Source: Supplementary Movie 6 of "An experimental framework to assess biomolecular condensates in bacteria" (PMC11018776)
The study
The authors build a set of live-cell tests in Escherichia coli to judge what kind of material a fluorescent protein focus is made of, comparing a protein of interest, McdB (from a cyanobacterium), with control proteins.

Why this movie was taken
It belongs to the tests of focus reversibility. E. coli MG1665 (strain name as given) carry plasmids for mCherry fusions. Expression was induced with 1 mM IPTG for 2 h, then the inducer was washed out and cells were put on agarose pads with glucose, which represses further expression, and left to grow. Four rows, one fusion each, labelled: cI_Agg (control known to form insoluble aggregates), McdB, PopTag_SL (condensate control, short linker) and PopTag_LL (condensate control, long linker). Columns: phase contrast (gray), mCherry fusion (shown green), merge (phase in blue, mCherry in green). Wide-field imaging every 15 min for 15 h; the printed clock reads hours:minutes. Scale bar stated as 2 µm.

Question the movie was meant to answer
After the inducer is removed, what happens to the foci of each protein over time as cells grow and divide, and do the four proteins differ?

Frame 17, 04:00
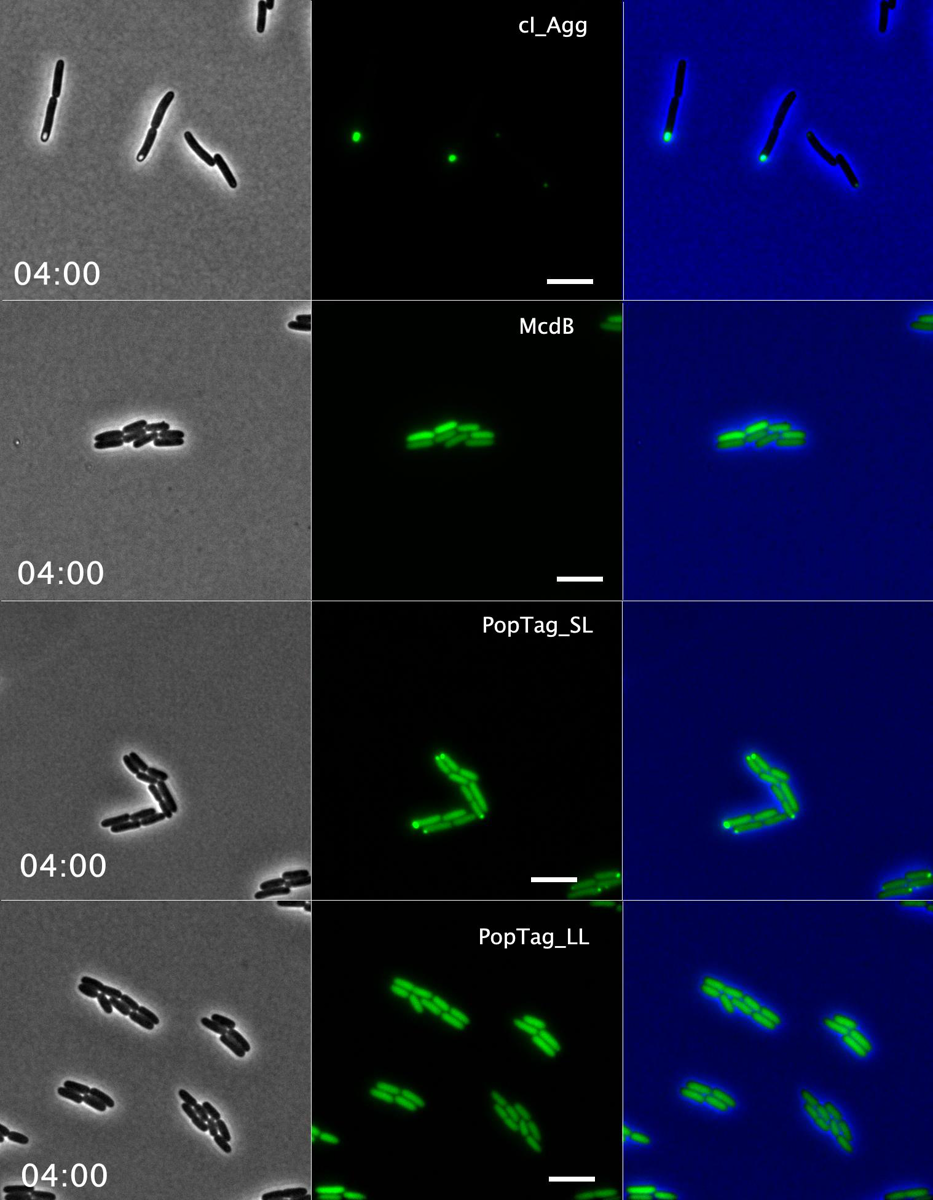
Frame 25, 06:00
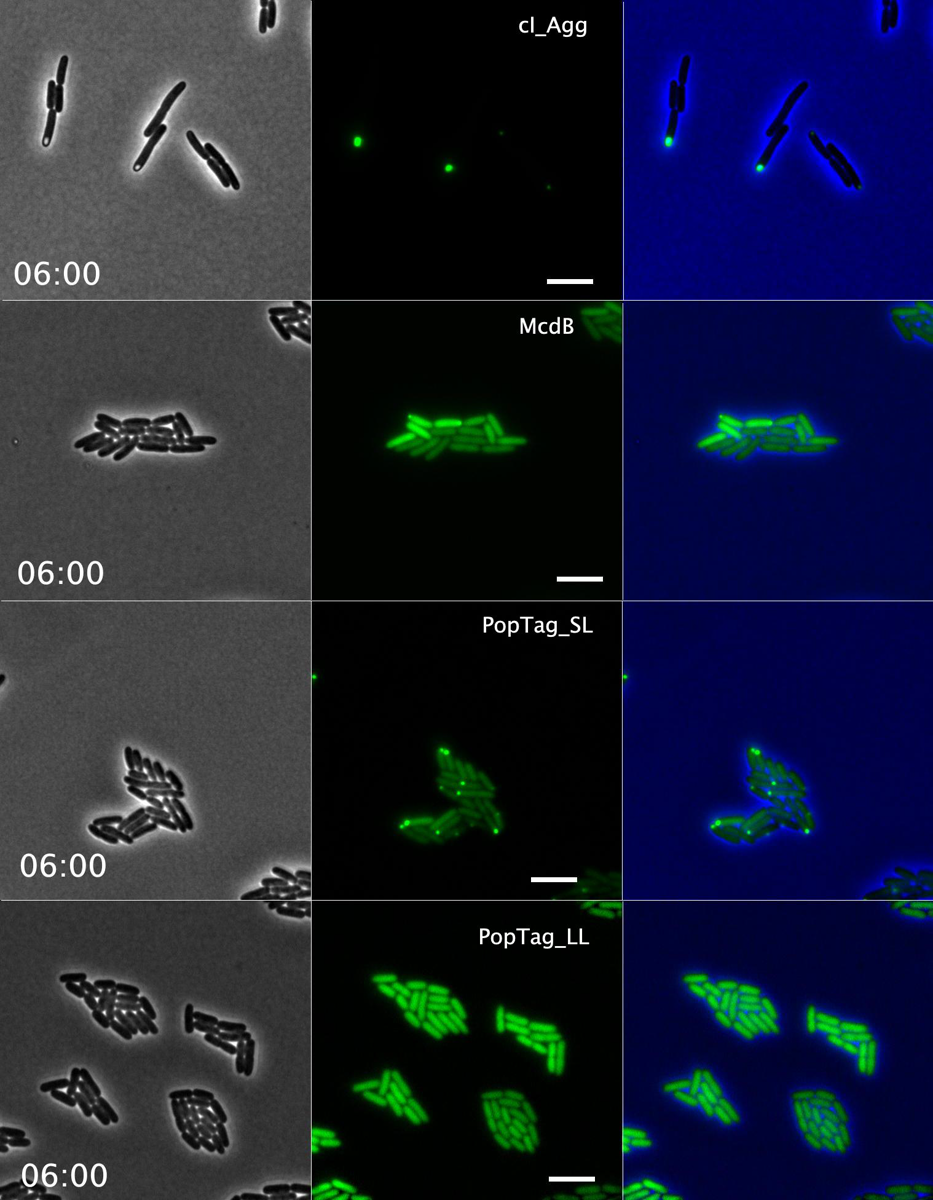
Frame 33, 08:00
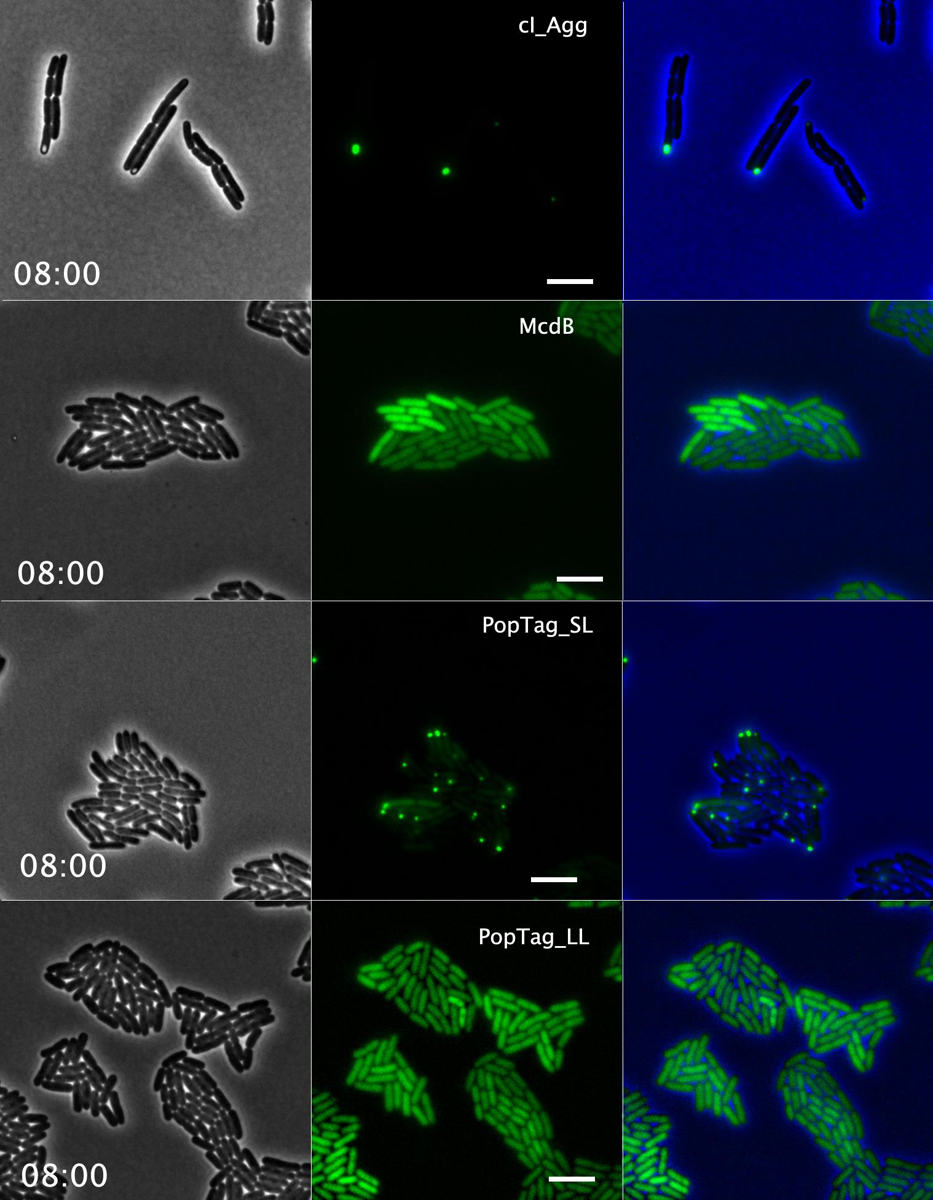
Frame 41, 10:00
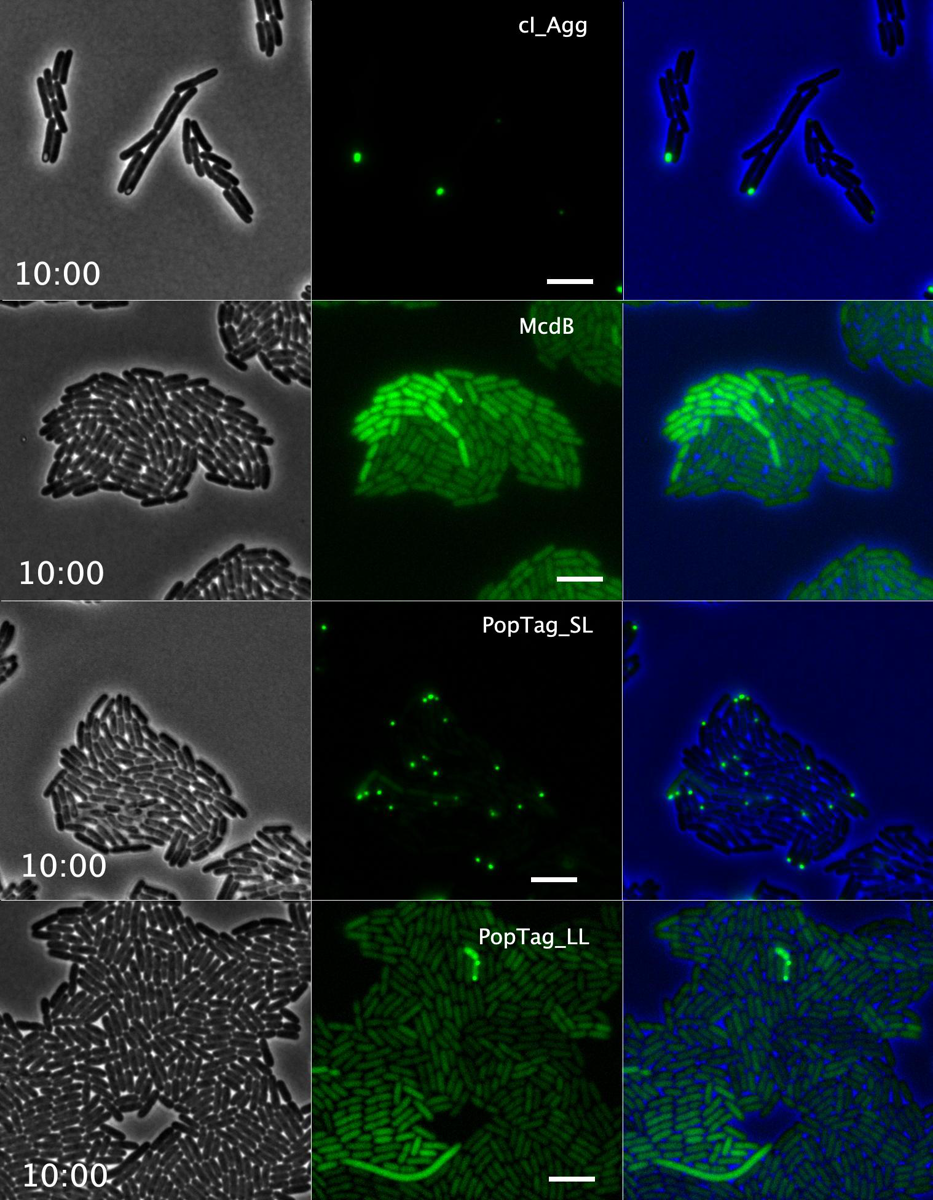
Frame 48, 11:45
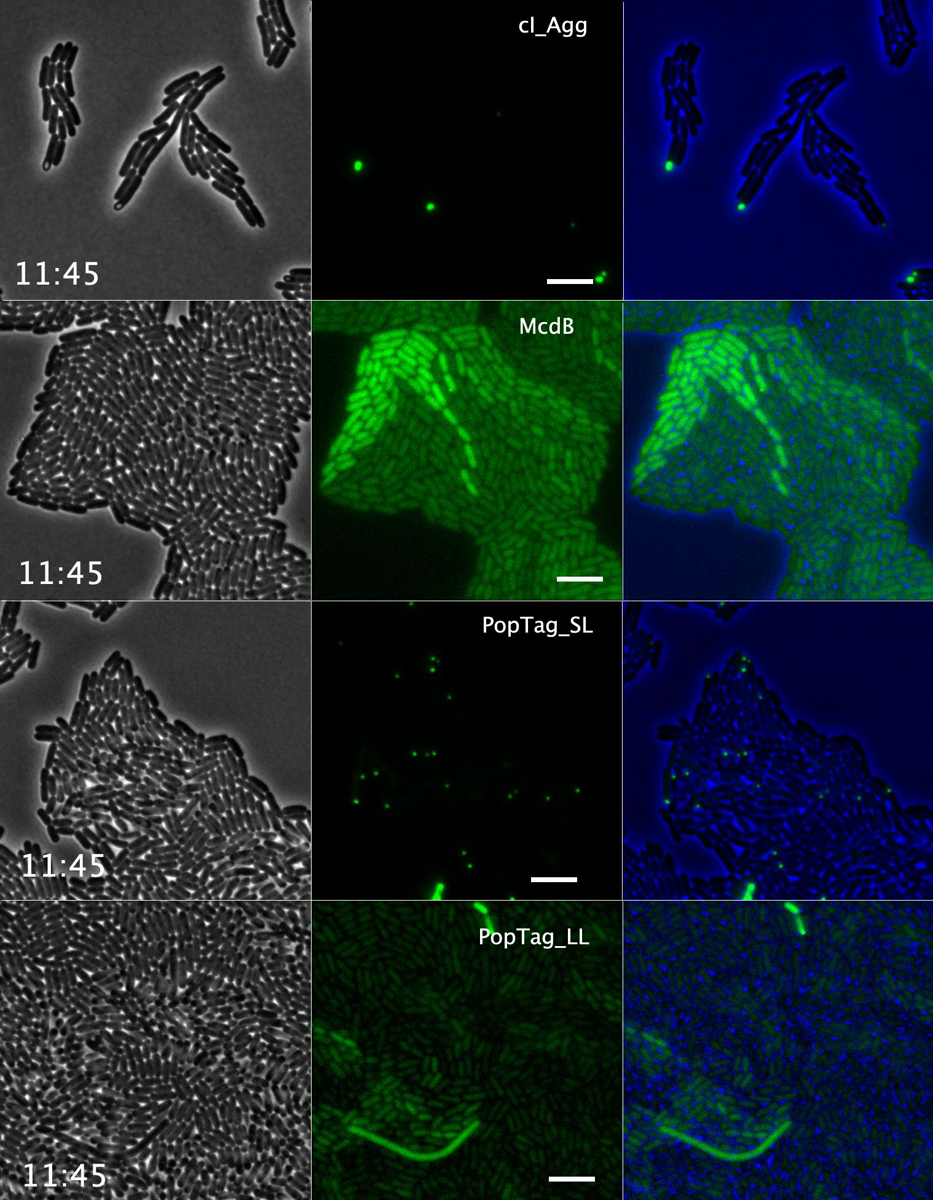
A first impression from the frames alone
PopTag_SL foci multiply while the dilute pool empties. In the frames, PopTag_SL goes from about five foci to about a dozen by 06:00 and just above twenty by 10:00. Over the same period its cytoplasm fades almost to background, and most new cells have no focus. Simple dilution of a two-phase system should shrink foci and hold the dilute phase near saturation, not add foci and deplete the cytoplasm. Inference: the saturation level may fall with colony age or physiology, the material may harden and capture remaining protein, or residual synthesis may nucleate foci. Small old foci may also be unmasked.

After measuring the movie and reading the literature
New protein clumps form while cell protein fades
In one colony of dividing bacteria, after the inducer was washed out, new bright protein clumps appeared from about 4 hours on and the clumps' share of the remaining fluorescence rose about tenfold; this did not happen in the one other movie tested, where cell division was blocked.

What is missing comes first. There are no raw intensities or lineages here, so the cause is untested. The one other movie tested went the other way: with division blocked, the PopTag_SL focus share falls from 0.173 to 0.009 over 10 h. What follows concerns one dividing colony.

When expression is switched off and cells divide, dilution should shrink and dissolve foci. In this colony it does so only at first. The foci's summed signal falls from 0.105 of the diffuse signal at 00:00 to about 0.015 near 03:00; clipped pixels distort the early value. Then it climbs to about 0.20 by 08:30-10:00, while foci rise from 6 at 04:00 to 13 at 06:00 and 22-25 by 10:00. Colony area grows faster than focus number, so most cells have no focus. The reader's description is right.

The emptying cytoplasm needs care. The SL frames checked are rescaled to their brightest pixels, so absolute fading cannot be read. The ratio above is immune to rescaling and to simple dilution. It survives a random-position null, removal of the halo and removal of the four brightest foci. It cannot tell capture from selective loss of diffuse protein. The aggregate control's ratio varies about twofold for no visible reason, well below the tenfold change here.

Are late foci old ones unmasked? Of 17 candidate births, 10 persist, and 7 of those 10 would have been detected one frame earlier. Injection recovers 53-90% of spots at 04:00 and nearly all at 06:00, but under half before 03:45. Masking may explain some early foci, not the trend. PopTag_LL shows no foci from 01:00 to 06:00 and cI_Agg stays at 4-5.

Growth doubles every two hours to 10:00, which gives no sign of an ageing colony. I favour late nucleation and near one-way capture by a gel-like material, at 40%. Weak FRAP recovery, no sharp threshold and 25% undissolved foci fit. Against it: cytoplasm beside foci is not depleted, cleaved mCherry should stay diffuse, and Movie 7. That last result favours the authors' explanation, unequal inheritance at division, which I put at 30%; the two can act together.

The paper reports that some SL foci reform after division. It tracked only first-frame foci, and Fig. S7a shows the 9 h colony without comment. What is added is the net rise and growing focus share in one colony. Raw images of the four replicates would settle it.

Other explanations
1. Unequal inheritance at division lifts one daughter over threshold (authors' explanation, Fig. 4g-h, 15 SL divisions): 30%. For: the rise is seen with division (Movie 6) and absent without it (Movie 7); near-focus cytoplasm lies above the colony median late on. Against: near-focus cytoplasm is unremarkable at f23-25 (0.54, 0.44), and inheritance alone does not obviously give a tenfold colony-wide rise.
2. Residual synthesis and mCherry maturation: 10%. Authors concede low residual expression; the diffuse signal gains on foci in the first 2-3 h. Against: glucose, and the focus share rises only later.
3. Selective loss of diffuse protein: 10%. Raises the ratio but does not create foci. Untested.
4. Threshold falls with colony age: 5%. Area doubling stays near 2 h to 10 h, though growth rate is only one aspect of physiology.
5. Unmasking plus rescaling as the whole cause: 5%. Rescaling is real. Masking is possible before about 03:45 and for 3 of 10 later births.
6. Focal drift: single-frame flicker exists (f14-16, lower right); it does not explain a trend over hours.
7. Splitting of old foci: doublets at the old pole; the 10 persisting births were each more than 9 px from any focus in the previous frame.

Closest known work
Nearest: PMC11018776 (source, opened): same experiment, reports foci reforming after division with unequal inheritance. Left as new: the net rise in focus number and the rise in focus share after an early fall, in one colony. PMC10104261 (preprint, opened by keyword): SL lifespan 11.0 +/- 4.4 h, focus intensity falling about two-fold, reformation put down to volume decrease; no net increase in the passages read. PMC9512792 (opened by keyword): linker length tunes PopZ/PopTag saturation, partitioning and FRAP, mostly in human cells; no washout growth series seen. PMC13159163 (abstract only): nucleation from supersaturated solution, in vitro. PMC8406143 (abstract only): aggregation in starved E. coli; cells here keep growing.

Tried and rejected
Early spot detectors: the first marked cell ridges; the others masked real foci because chroma subsampling leaks red into small green spots. Replaced by luminance and a fixed label mask. Total green as protein amount: rejected for per-frame rescaling. Slowing growth as cause: not supported to 10 h. Late LL counts: texture. Contrast list for the lower-right colony: false positives at tips of isolated cells; that colony rests on images in a check. 7 of 17 candidate births did not persist and were dropped. cI_Agg ratio wanders between 0.055 and 0.113 with no new foci, so twofold changes in this ratio mean little; the SL change is tenfold. Movie 7 and near-focus cytoplasm went against my first reading and lowered its probability.

